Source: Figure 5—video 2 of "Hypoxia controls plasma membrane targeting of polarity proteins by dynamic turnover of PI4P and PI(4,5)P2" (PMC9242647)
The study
The authors live-image Drosophila ovarian follicle epithelial cells ex vivo (and cultured human cells) to ask how low oxygen affects the lipids PI4P and PIP2 at the plasma membrane, and which genes matter for this. Dissected ovaries sit in a gas chamber flushed with 0.5% O2 (hypoxia), then with normal air (reoxygenation).

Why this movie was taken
It tests Rbo, the fly homologue of EFR3, a protein needed to place the PI4P-making kinase PI4KIIIα at the plasma membrane. The epithelium is mosaic: rbo-RNAi cells are marked by RFP (magenta, in nuclei); unmarked cells are wild type. Green is P4M×2::GFP, a PI4P sensor; PI4P is found at the plasma membrane and on intracellular compartments such as endosomes and Golgi. Left panel: merge; right panel: green alone. The printed clock, apparently hr:min:sec, runs from 00:00:00 to 01:42:20. The time of the gas switch is not printed in the frames shown, and no scale bar is visible.

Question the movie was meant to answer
How does the PI4P sensor's distribution change over hypoxia and reoxygenation, and do rbo-RNAi cells differ from their wild-type neighbours?

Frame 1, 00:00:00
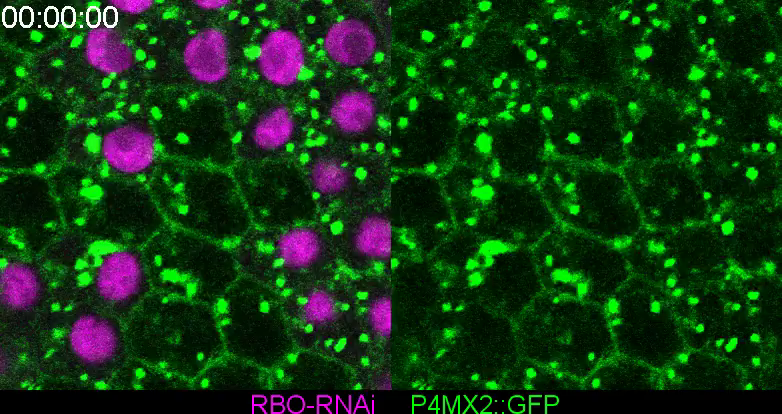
The follicle epithelium is a single layer of tightly joined cells around the germline, and here it carries its own control: wild-type cells sit directly against neighbours depleted of Rbo, identified by RFP in their nuclei. In other systems, Rbo/EFR3 is a lipid-anchored scaffold that docks the PI4KIIIα complex at the plasma membrane [PMC11661448], where the kinase uses ATP to phosphorylate PI into PI4P, while other PI 4-kinases supply Golgi and endosomes. P4M×2::GFP binds PI4P, so its location reports where accessible PI4P lies. Low oxygen should strain ATP supply, and restoring air tests whether the plasma-membrane pool can be rebuilt, and whether that requires Rbo.

At the start, wild-type cells hold a modest PI4P pool at their plasma membranes, since the sensor traces thin, continuous outlines where they abut one another. Rbo-depleted cells hold less: most of their shared borders carry only faint, patchy sensor, with well under half the wild-type contrast, consistent with reduced rather than absent plasma-membrane PI4P. Diffuse cytoplasmic haze, probably unbound probe, is similar in the two genotypes. Both also keep bright puncta, probably Golgi and endosomes, so intracellular PI4P persists without normal Rbo levels. A border between unlike cells cannot be assigned to one cell. The gas state is not printed, so I treat this only as the starting point.

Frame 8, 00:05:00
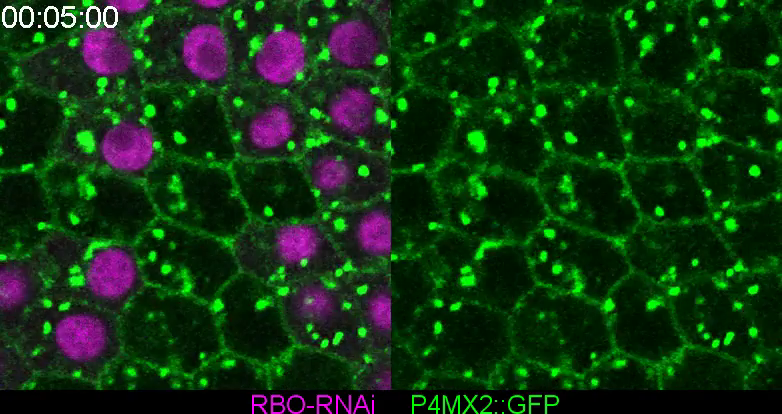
The Rbo-depleted cells begin to hold more PI4P at their surfaces, while wild-type cells stay about level. Over the five minutes faint, partly broken outlines grow clearer between neighbouring depleted cells; wild-type outlines look smoother but do not gain contrast and remain clearly stronger. Free probe may be binding newly accessible membrane PI4P, and the depleted cells could supply that PI4P through residual Rbo after incomplete knockdown, or from another source.

Intracellular PI4P compartments persist in both genotypes. Their puncta move and regroup, and together they already cover about a fifth less area, but probe transfer from them to the surface cannot be shown here.

RFP also starts to leave the depleted cells' nuclei: nuclear signal falls by about a fifth while their cytoplasm brightens, so this is leakage rather than bleaching alone. In other cells, energy depletion impairs nuclear import, so this tentatively suggests that ATP is beginning to fall. The field drifts slowly, and a small focal change could alter some clusters and nuclear profiles. There is no hypoxia-like collapse of the surface pool so far, and the gas state remains unknown.

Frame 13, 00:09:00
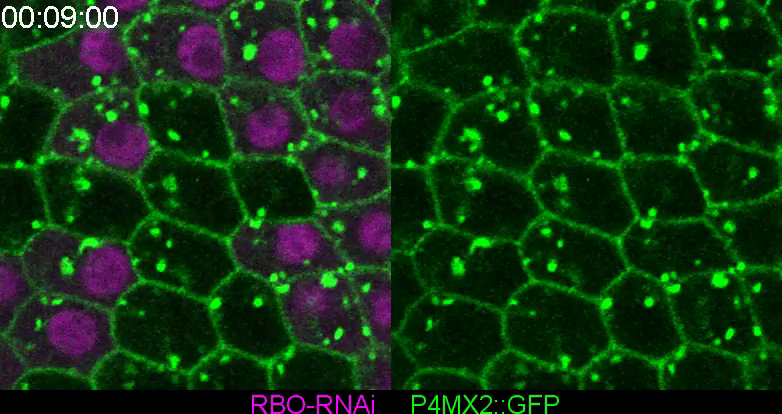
Plasma-membrane PI4P is now building in both genotypes, and the Rbo-depleted cells are narrowing the gap. Minute by minute, their shared borders progress from faint, broken traces to nearly continuous outlines. Most remain weaker than wild-type borders, which now strengthen too. Partial Rbo loss therefore limits surface PI4P without preventing its accumulation.

Intracellular PI4P is moving the other way: several large wild-type clusters shrink or fragment and many cells show fewer puncta, though bright ones persist. Loss of sensor-binding sites inside may free probe for the surface, so part of the gain could be redistribution rather than new lipid. If hypoxia has begun, falling ATP could also slow PI4P conversion to PIP2, or PIP2 could be dephosphorylated back to PI4P; both are guesses.

RFP keeps leaking: by nine minutes the nuclei have lost nearly half their signal and the cytoplasm around them holds about twice its starting level. Both changes run through the whole clone, so they fit failing nuclear import better than focal drift, although the field is still sliding slowly.

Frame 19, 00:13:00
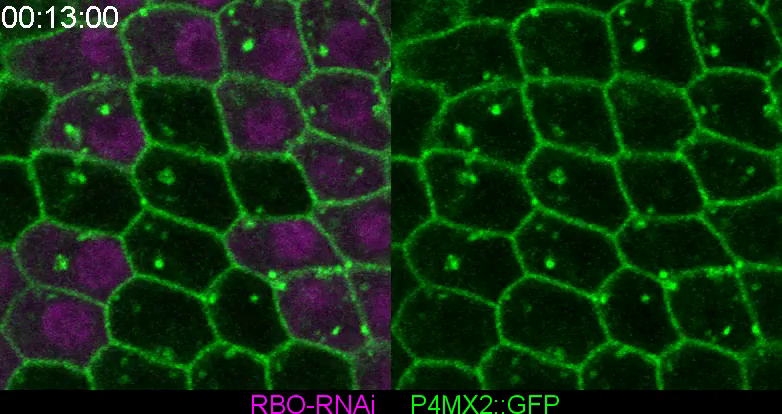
The cells are now visibly shifting their accessible PI4P from internal compartments to the plasma membrane, in both genotypes. P4M×2 outlines grow brighter and more even each minute, while many puncta fade where they sit instead of moving to the surface. Small ones mostly vanish and several larger clusters dim in place, although a few stay bright; puncta now cover about half the area they did four minutes earlier. Loss of PI4P from Golgi or endosomes, probably as their kinases run short of ATP, would free probe to bind the surface, so brighter outlines need not mean new plasma-membrane synthesis.

Rbo-depleted cells take part fully: most of their shared borders are now continuous, at roughly three-quarters of wild-type contrast. Reduced Rbo therefore does not block this shift.

RFP continues to drain from the nuclei, which keep recognizable outlines while their contrast with the cytoplasm falls. Nuclear import is now badly impaired although the surface pool is at or near its strongest, which tentatively fits hypoxia; bleaching could contribute a little.

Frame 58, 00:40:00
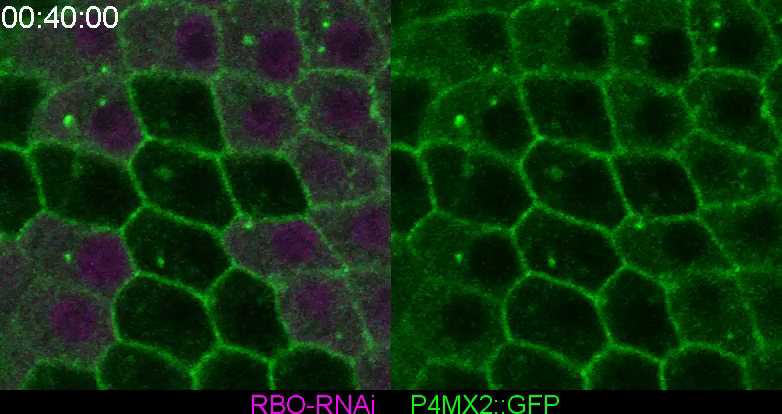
The Rbo-depleted cells are now losing their plasma-membrane PI4P well ahead of their wild-type neighbours. Their outlines stop gaining at about 20 minutes, and from then cytoplasmic haze builds as their shared borders thin; by 40 minutes more than half of their border contrast is gone, and some borders are broken or blank while others remain as faint lines. The haze leaves nuclei dark, as expected for released sensor too large to enter them readily. Puncta continue to dim in both genotypes throughout.

Wild-type cells hold their surface pool until about 30 minutes and then slip slowly, losing roughly a quarter of their contrast by 40 minutes. Borders between them stay continuous, with little haze inside.

Since unlike cells share the same gas and medium, Rbo probably acts cell by cell to sustain this pool. If hypoxia is under way, limited ATP and poorly anchored PI4KIIIα could let synthesis fall behind PI4P turnover sooner in depleted cells. The sensor cannot separate slower synthesis from faster removal.

Rbo-depleted cells thus joined the early rise but could not maintain it. RFP remains largely cytoplasmic, still consistent with nuclear leakage.

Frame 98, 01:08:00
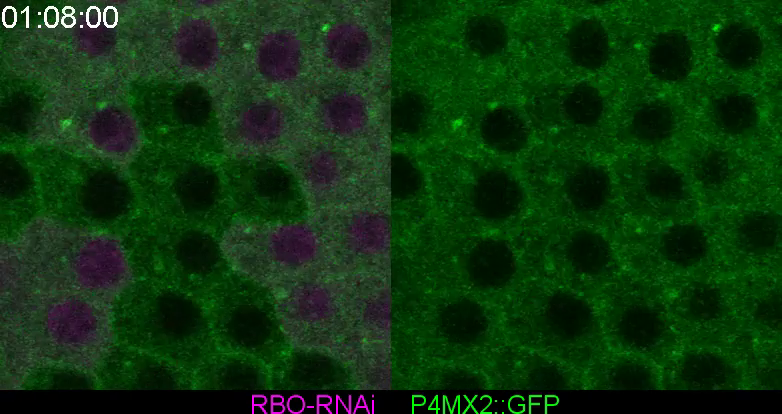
The wild-type cells now lose their plasma-membrane PI4P too, roughly ten minutes after their Rbo-depleted neighbours: wild-type outlines reach half their contrast at about 45 minutes, against about 34 minutes in the depleted cells. The slow slip seen before 40 minutes steepens as haze builds in wild-type cytoplasm; by 54 minutes borders are thin, and by 68 minutes only traces remain, mainly among a few wild-type cells. Sensor has moved into the cytoplasm around dark nuclei, so the probe is released rather than destroyed. Rbo-depleted cells lose their last border fragments by about 53 minutes, wild-type cells about ten minutes later, and a few bright puncta outlast the surface pool.

The membranes themselves have not broken down: cytoplasmic RFP still stops sharply at clone edges.

Normal Rbo therefore delays this loss but does not prevent it. If hypoxia continues, ATP probably falls until even well-anchored PI4KIIIα cannot match PI4P turnover; poor anchoring would bring that point sooner. Weaker probe binding, for example from cytosolic acidification, is not excluded.

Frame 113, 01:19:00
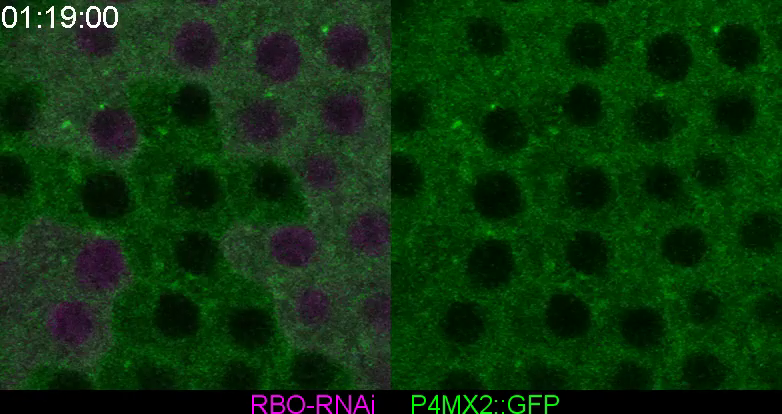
The wild-type cells finish losing their detectable plasma-membrane PI4P, and the epithelium settles into a depleted state in which genotype no longer matters to the sensor. The last outline fragments among wild-type cells fade over these eleven minutes, leaving P4M×2 as a grainy haze throughout the cytoplasm of both cell types. A few bright puncta persist almost in place, mostly in Rbo-depleted cells, so some intracellular PI4P probably turns over slowly or is protected.

Rbo therefore affected when the surface pool was lost, but not its visible endpoint. The sensor is now at its floor, so small remaining differences between genotypes could be missed.

The cells still keep the probe out of their nuclei and cytoplasmic RFP within clone edges, which argues against general lysis. RFP has not visibly returned to nuclei and no outlines reappear, so nothing yet suggests energy recovery. If air has returned, the cells do not show it.

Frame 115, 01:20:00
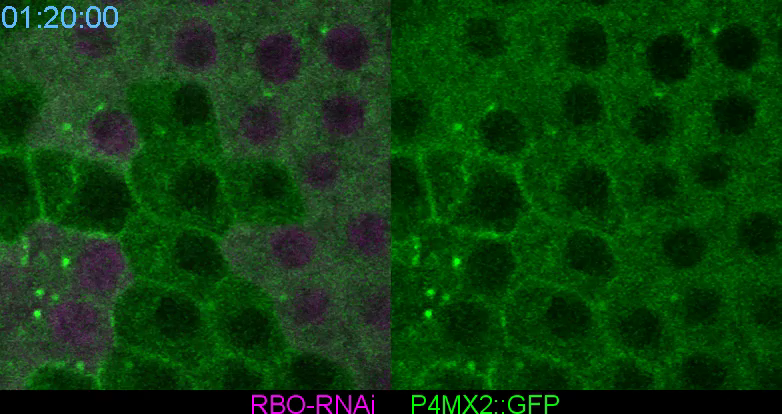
The wild-type cells abruptly begin rebuilding accessible plasma-membrane PI4P: between clock 01:19:00 and 01:20:00 P4M×2 outlines reappear where they adjoin one another, while the haze thins in the cells with the clearest outlines. The printed clock changes style in this frame, probably marking the start of a new reoxygenation recording; because recovery is already showing, air probably returned just before it. Overall signal also steps up at this join, so only its pattern, not its brightness, can be compared across it. If the clock runs on without a gap, such speed suggests that PI and the kinase machinery remained available and that returning ATP restarted synthesis, with no need for new protein. The depleted state is therefore reversible, which further argues against lysis.

Rbo-depleted cells respond differently. Their shared borders stay blank, yet several bright puncta appear in the clone beside the fastest-recovering wild-type cells, so intracellular PI4P, probably Golgi or endosomal, seems to recover without normal Rbo levels. This fits Rbo anchoring PI4KIIIα specifically at the surface, though delay and failure cannot yet be separated.

Recovery is patchy, with wild-type cells farther across the field lagging; uneven oxygen delivery or slight focal tilt could explain this. RFP remains partly cytoplasmic, so nuclear import has not visibly recovered.

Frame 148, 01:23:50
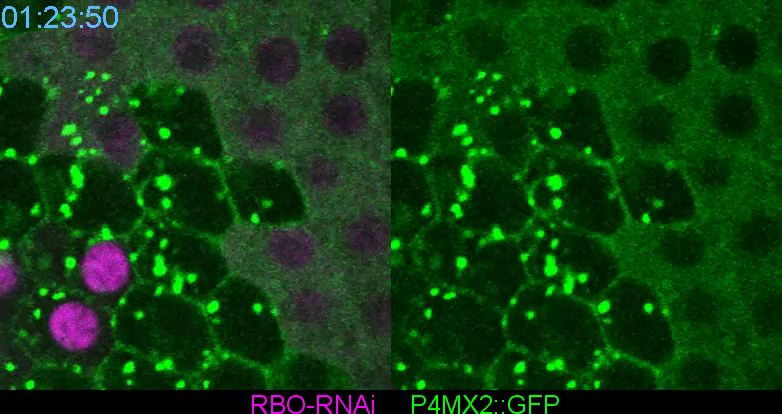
The wild-type cells rebuild their PI4P pools in sequence: plasma membrane first, then internal compartments. Surface recovery crosses the field in little more than a minute, outlines passing half their rise between about 01:20:20 and 01:21:30, and cytoplasmic haze drains; the outlines peak between about 01:21:20 and 01:23:00. Puncta then brighten rapidly while the outlines thin, so the sensor reverses its early shift to the surface. Internal PI4P probably competes for limited probe, and returning ATP may also drive surface PI4P into PIP2.

The Rbo-depleted clone enclosed by the fastest-recovering cells skips the surface stage. Its puncta brighten and haze clears, but its shared borders stay blank or barely traced, so here Rbo matters for surface recovery rather than internal PI4P.

Its nuclei also refill with RFP as its cytoplasm clears, reaching about half their final level near 01:22, so nuclear import has restarted a minute or two after puncta returned.

One nearer depleted cell regains puncta from about 01:22 while its nucleus stays leaky. Depleted cells across the field keep their haze and leaked RFP, even where they touch recovered wild-type cells. Spreading reoxygenation may explain part of this lag, but genotype could contribute.

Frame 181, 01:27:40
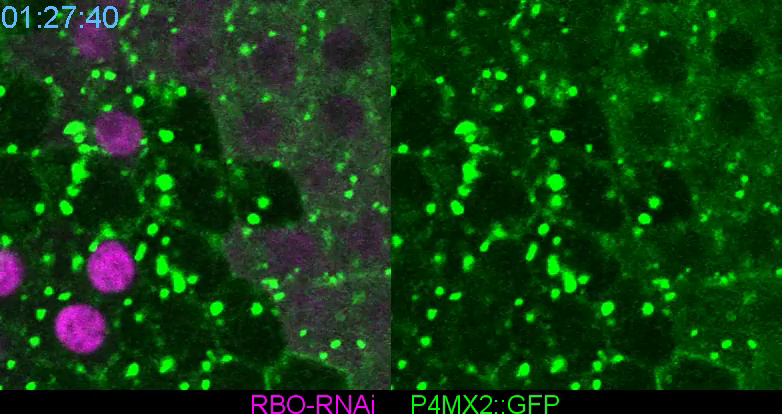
The Rbo-depleted cells that had lagged now rebuild internal PI4P without first forming clear surface outlines. Small puncta emerge through their cytoplasm from about 01:26 and multiply quickly over the next minute or so, while the haze thins. Most of their shared borders stay blank; a faint linear trace suggests some residual surface PI4P. Their earlier lag was therefore delay rather than failure. Wild-type cells directly beside them had formed puncta two to four minutes earlier, so slower energy recovery or PI4P rebuilding in the depleted cells probably adds to uneven reoxygenation; the early recovery of the other depleted clone shows that position matters too. The missing surface stage in a second group strengthens the case that Rbo matters mainly for plasma-membrane PI4P.

Wild-type cells complete their shift inward: most outlines fade almost to background by about 01:26 while bright puncta persist, so the surface rebound is a brief overshoot in accessible PI4P. Conversion to PIP2 or competition for probe remains possible.

In one depleted cell, puncta were already bright before its nucleus refilled with RFP, and many newly punctate cells still have leaked RFP. Internal PI4P thus recovers before nuclear import.

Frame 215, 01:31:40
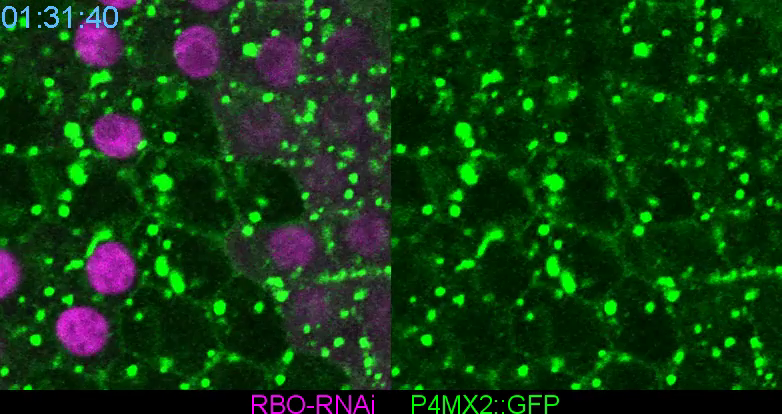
The lagging Rbo-depleted cells now complete their recovery, clearing P4M×2 haze into brighter puncta and then restarting nuclear import. RFP refills their nuclei one after another: a nucleus near the first-recovered area fills between about 01:29:00 and 01:30:20, and others follow by 01:31:40, while cells deeper in the clone remain leaky. Puncta preceded nuclear refilling by minutes in these cells too, so import probably needs a fuller energy recovery, or simply takes longer. The staggered order fits spreading reoxygenation.

Wild-type cells slowly restore a modest plasma-membrane PI4P pool. Thin outlines re-emerge between them from about 01:29:40 while bright puncta persist, so the post-overshoot low was temporary, and this second rise does not require visible loss of internal PI4P. Synthesis and turnover are probably approaching balance.

Most borders between Rbo-depleted cells stay blank. The line I read as residual surface PI4P brightens but looks beaded, so it may instead be compartments aligned near a border.

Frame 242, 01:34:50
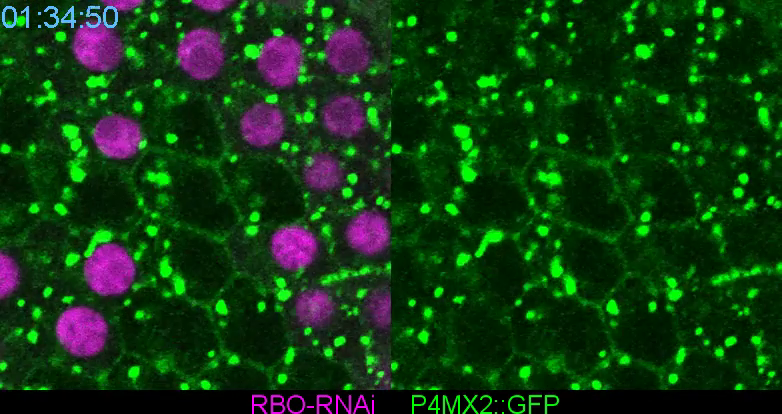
The Rbo-depleted cells now restore nuclear import across nearly the whole clone, so their energy-dependent functions recover although their surface PI4P does not. Nuclei deep in the clone become distinct from about 01:32:40 to 01:33:20 and keep filling as cytoplasmic RFP drains, with a few still dim at 01:34:50. Their PI4P puncta formed several minutes earlier, which repeats the order seen in other depleted cells. Their persistently blank borders are therefore hard to blame on lagging reoxygenation alone, and impaired PI4KIIIα anchoring becomes the likelier cause. Wild-type cells carry no RFP, so import cannot be compared between genotypes.

Wild-type cells continue to consolidate their plasma-membrane PI4P: thin outlines become more continuous around many of them while bright puncta persist. Both pools now coexist as they did at the start, with puncta back to about their starting extent but outlines still clearly weaker, which suggests that synthesis and turnover are approaching a new balance. The beaded line within the clone follows a border that was outlined during the early rise, but it does not extend into a cell outline, so it remains an uncertain sign of surface PI4P.

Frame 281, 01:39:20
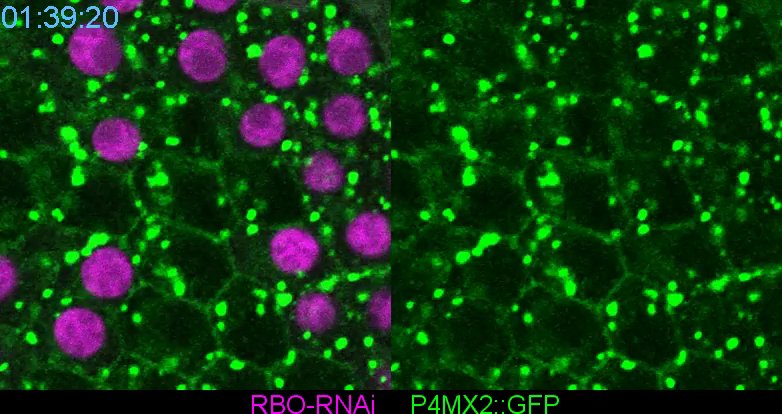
The epithelium has settled into a near-steady state, with the genotypes differing mainly at the plasma membrane. Wild-type cells keep thin PI4P outlines beside bright puncta. These outlines vary in completeness from minute to minute and gain only slightly overall, so the second surface rise is levelling off and synthesis probably now roughly matches turnover. Internal compartments stay mobile: small puncta shift and regroup, while larger clusters change shape almost in place, without a clear loss of total signal.

Rbo-depleted cells hold RFP in their nuclei and P4M×2 in puncta, yet most of their shared borders remain blank or faint. With internal PI4P and nuclear import recovered, several more minutes without outlines make simple delay less likely. These cells also began the movie with weak borders, so they seem to have returned to their own low baseline. The beaded line in the clone becomes more irregular and still does not close around a cell. Since it sits along a former outline between two depleted cells, it could be compartments gathered at that border or a local patch of membrane PI4P.

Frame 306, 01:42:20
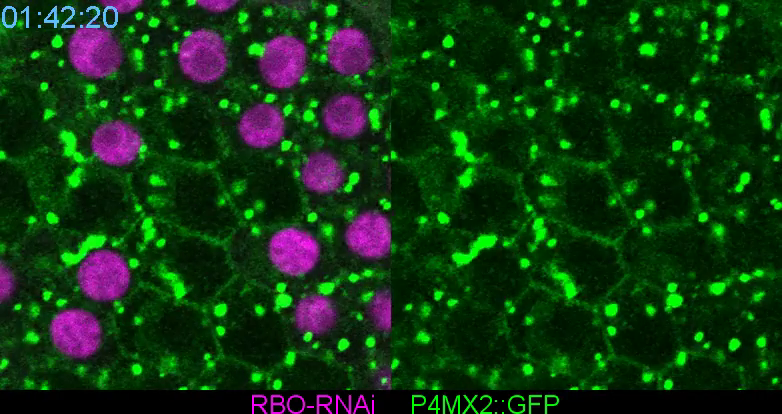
The epithelium holds its recovered state to the end, with no sustained change in either PI4P pool. Wild-type cells keep thin plasma-membrane outlines, at roughly 70% of their starting contrast, and Rbo-depleted cells keep RFP in their nuclei and mostly blank or faint shared borders. Internal compartments remain mobile: beside one depleted nucleus, a large cluster meets a neighbouring punctum to form a bent chain, which could be contact or fusion. The beaded line in the clone resolves into separate puncta along a cell border, which now favours compartments gathered there over a rebuilt continuous surface pool.

The depleted cells' borders end about as weak as they began. What distinguishes these cells from wild type is therefore a low resting surface pool, earlier surface loss in the depleted phase and little or no surface overshoot on recovery. Across the movie, Rbo thus supports plasma-membrane PI4P maintenance and rapid rebuilding, probably through PI4KIIIα anchoring, while internal PI4P recovers, though often later, without normal Rbo levels. Kinase location, ATP and PIP2 were not seen directly.

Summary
Follicle cells hold PI4P at the plasma membrane and on internal compartments, and P4M×2 shifts between these and the cytosol. At the start, wild-type cells had thin outlines, Rbo-depleted cells had weaker ones, and both had puncta. By 13 minutes many puncta had dimmed and outlines were strong in both genotypes. Depleted cells lost their outlines from about 20 minutes (half gone by about 34) and wild-type cells from about 30 (half gone by about 45); by 79 minutes the probe was almost wholly cytosolic in both.

At 01:20:00, when the clock changes style (probably the start of the air recording), wild-type outlines were already returning; they peaked by about 01:23, then faded by about 01:26 as puncta brightened. Thin outlines re-formed from about 01:29:40, reaching roughly 70% of their starting contrast. Depleted cells rebuilt puncta, and later nuclear RFP, with little surface stage. Falling and returning ATP, with Rbo anchoring PI4KIIIα, probably explains this. ATP and the kinase were not imaged here; in the study's HEK293 recording, blocking ATP weakens the surface sensor reversibly.

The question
The movie answers the localization question clearly, and the genotype question clearly in this field. The sensor moves from puncta to the surface (00:13:00), into the cytosol (by 01:19:00), then back to the surface and finally to puncta plus a modest surface pool (01:20:00–01:42:20). Rbo-depleted cells start with a weaker surface pool, join the early rise, lose surface sensor about ten minutes sooner (00:40:00) and largely lack the rebound (01:23:50), while their puncta recover (01:31:40). Rbo thus supports surface PI4P maintenance and rebuilding. The mechanism is answered only partly: gas times are inferred, signal brightness steps up where the recording restarts, probe competition complicates intensities, and one mosaic field with one RNAi cannot exclude off-target effects.

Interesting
1. Rbo-depleted cells gain strong outlines early (00:13:00) but barely rebound after 01:20:00. Cells depleted of TTC7 or PI4KIIIα also appear to gain outlines early in companion recordings, so this is not peculiar to Rbo. The early rise may reflect freed probe, PIP2 dephosphorylation or residual Rbo, whereas the rebound needs rapid synthesis. The contrast is clear; its cause is uncertain. Image PIP2 and PI4P sensors together, with PI4KIIIα inhibition before each phase.

2. Nuclei lose about half their RFP within the first ten minutes, before surface PI4P is lost, and puncta recover minutes before nuclei refill. Nuclear import may need more energy than internal PI4P synthesis. I am confident of the order in several depleted cells, but not of the cause. Pair an ATP sensor with an import reporter in wild-type cells too.

3. Recovery is patchy. Wild-type outlines return across the field in little more than a minute, and one depleted clone regains puncta at once, yet other depleted cells form puncta two to four minutes after the wild-type cells they touch. Oxygen gradients, differing energy reserves and genotype may all contribute. The patchiness is clear, its source is not. Map oxygen and ATP in all-wild-type epithelia, and vary clone position.

